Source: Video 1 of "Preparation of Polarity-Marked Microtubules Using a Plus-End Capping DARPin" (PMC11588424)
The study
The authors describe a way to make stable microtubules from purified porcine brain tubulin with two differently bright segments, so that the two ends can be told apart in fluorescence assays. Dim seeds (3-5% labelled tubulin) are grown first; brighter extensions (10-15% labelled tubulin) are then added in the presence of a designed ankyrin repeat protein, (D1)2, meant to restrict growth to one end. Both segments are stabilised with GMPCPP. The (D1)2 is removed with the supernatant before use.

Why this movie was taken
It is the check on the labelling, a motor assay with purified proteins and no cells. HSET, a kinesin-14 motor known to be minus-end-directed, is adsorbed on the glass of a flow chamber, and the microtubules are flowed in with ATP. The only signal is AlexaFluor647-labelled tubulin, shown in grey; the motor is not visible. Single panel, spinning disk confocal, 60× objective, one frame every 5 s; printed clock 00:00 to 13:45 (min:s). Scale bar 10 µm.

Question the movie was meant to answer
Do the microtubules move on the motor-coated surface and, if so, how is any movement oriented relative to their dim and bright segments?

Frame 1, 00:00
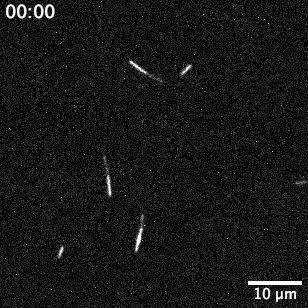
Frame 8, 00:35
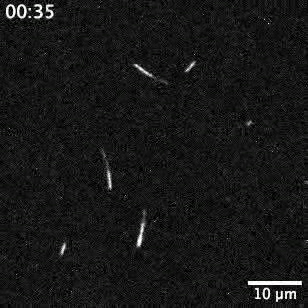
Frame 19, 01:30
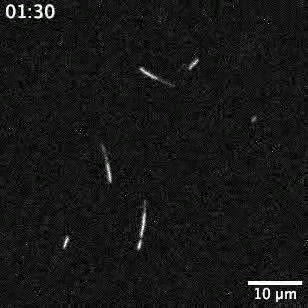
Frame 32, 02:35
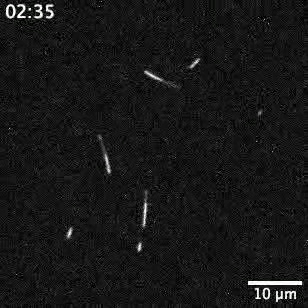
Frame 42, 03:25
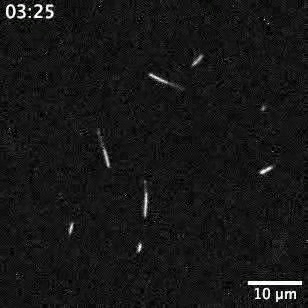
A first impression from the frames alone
HSET-driven microtubules almost all veer the same way (counterclockwise as displayed), whatever their heading: a possible chiral bias in gliding. Seen, from rough by-eye headings with up as 90°: the lower original turns from about 80° to 135°, the middle original from about 98° to 128°, and the upper original from about -34° to -14°. The small faint filament's path turns from about 45° to 75°, the lower-left from about 65° to 90°, and the right-hand from about 25° to 37°. The lower-edge filament turns from about 70° to 95°, the uniformly dim newcomer from about -113° to -93°, and the rear piece from slightly below to slightly above horizontal. All of these are left turns, roughly 1-2° per µm for the long filaments. The very bright-tailed filament drifts left and then partly back, so it is the weak case. Uniform flow would pull all tips toward one direction. Here up-headed tips move left, down-headed tips move right and right-headed tips move up, so flow does not explain it. Stage or camera rotation is unlikely because the stuck companion keeps its tilt and place. The notes treated each curve as random tip swinging, but one shared sign suggests a systematic sideways bias. Established: the kinesin-14 Ncd rotates gliding microtubules about their long axis. Inference: an off-axis HSET stroke, or axial rotation making the free leading tip roll sideways on the glass, would bias where the next motor captures it. A chiral microtubule lattice could also contribute.

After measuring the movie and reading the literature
Microtubules driven by HSET mostly steer left
Nine of nine measurable microtubules pushed over glass by the motor HSET curved to the same side as they travelled, whichever way they were heading, but the cause of this shared turn was not tested.

The cause cannot be tested on this file: there is no second motor, no axial-rotation signal and no handedness calibration. What can be tested is whether the shared turn is real.

HSET, a minus-end-directed kinesin-14, drives these microtubules with their dim plus-ends leading. The first reader noticed that nearly all veer left. I tracked every filament. Nine of nine movers with a measurable path curve counterclockwise as displayed, by 0.4 to 2.7 degrees per µm. The mean is 1.31, a radius of about 44 µm, p=0.0007. Body axes turn left in ten of ten. On rechecking I withdrew one path: the lower-edge filament's strong curvature came from my mask over the scale bar, and in clear frames its path is straight.

The turning is not smooth. Three of 30 short path blocks bend right, some filaments rotate back for minutes, rates vary sevenfold, and two near-stalled filaments say nothing.

Simple artefacts fail. Bearings between stuck and near-stalled filaments stay within half a degree late in the movie; turning is not synchronous; removing drift keeps all signs. Flow or a uniform motor gradient alone predicts seven of nine signs and fits clearly worse than one constant turn, as does alignment to an axis. A weak flow term on top remains possible.

Figure 2 shows filaments in another layout. All four turn left, three beyond reading error. The paper never mentions turning, and its other figures add nothing.

Body axis and travel direction agree to about 3°, with small residual slips, and the long bodies bend left, weakly in the bright-tailed one. So these filaments mostly follow a curved track and do not slide sideways much. The simplest inference is that surface motors push or yaw the free leading end to one side. The related kinesin-14 Ncd is known to rotate gliding microtubules and coil them. A lattice contribution is not excluded.

The nearest published result I opened is Tetrahymena outer-arm dynein: left-turning gliding, radius near 235 µm, without rolling, suggested to be perhaps unique to axonemal dyneins. What is left as new is the same kind of turning, tighter, on a kinesin-14. It rests on one movie and three stills and should be claimed no wider. The deciding test is signed curvature over many fields on HSET and on kinesin-1 using the same microtubules, with mirror flips calibrated.

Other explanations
1. Chance, about 0.07. For: few filaments, one or two chosen fields, visible wander. Against: 9/9 paths, plus 4/4 in Figure 2 (13/13 gives p=0.0002 by sign test; one Figure 2 turn is within error).
2. Lattice chirality or fixed bends, about 0.18. For: GMPCPP microtubules are mostly 14-protofilament with left-handed supertwist; long bodies do bend left. Against: supertwist alone gives rotation about every 8 µm, not one-sided turning; random bends should vary in sign. Not tested; needs kinesin-1 on the same microtubules.
3. Flow, convection or a uniform motor-density gradient, about 0.07. For: an extra heading term is allowed. Against: alone it gets 7 of 9 path signs and 9 of 14 turns including Figure 2; the chamber was sealed.
4. Field rotation or drift, about 0.01. Against: stuck geometry, unsynchronised turning, drift correction.
5. Contacts or local patchiness of motors, about 0.05. For: could explain spread. Against: contact frames were cut and filaments are separated; patchiness should not share a sign.

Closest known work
NEAREST: PMC9537190 (opened, passages), Tetrahymena outer-arm dynein. Same: gliding microtubules turn left in the authors' setup, plus-end leading, without rolling, torque-generating motor. Differs: dynein, radius about 235 µm against about 44 µm here; it says such orbits had been reported only for Chlamydomonas inner-arm dyneins and may be unique to axonemal dyneins. Left as new: one-handed turning with a kinesin-14.
PMC7244531 (opened, passages): Ncd axial rotation and right-handed helical sliding; no curved gliding paths in passages read.
PMC4569553 (opened, passages): axial rotation on kinesin and dynein; cites end curvature as a sign of kinesin-14 torque.
PMC10374968 (opened, passages): myosin-1D drives actin in leftward circles.
PMC12956854 (opened, passages): cyanobacteria turn right through axial rotation.
PMC8866476 (opened, passages): gliding path fluctuations and applied-force curvature.
PMC6198040, PMC6037785 (opened, passages): HSET; no turning found.
PMC9894751 (opened, passages): loop sense set by nematic defects, a different cause.

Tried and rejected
Tested and rejected as sole causes: field rotation, drift, uniform flow or gradient, axis alignment, gross sideways slip. Withdrawn: my own lower-edge path curvature (mask artefact). Near-stalled filaments gave no usable curvature; the second stuck spot is nearly round and its rotation rates are noise. Predicting the sign from Ncd was abandoned because image mirroring is unknown. Figure 2 and the source text were opened alongside tracking, before the last controls.

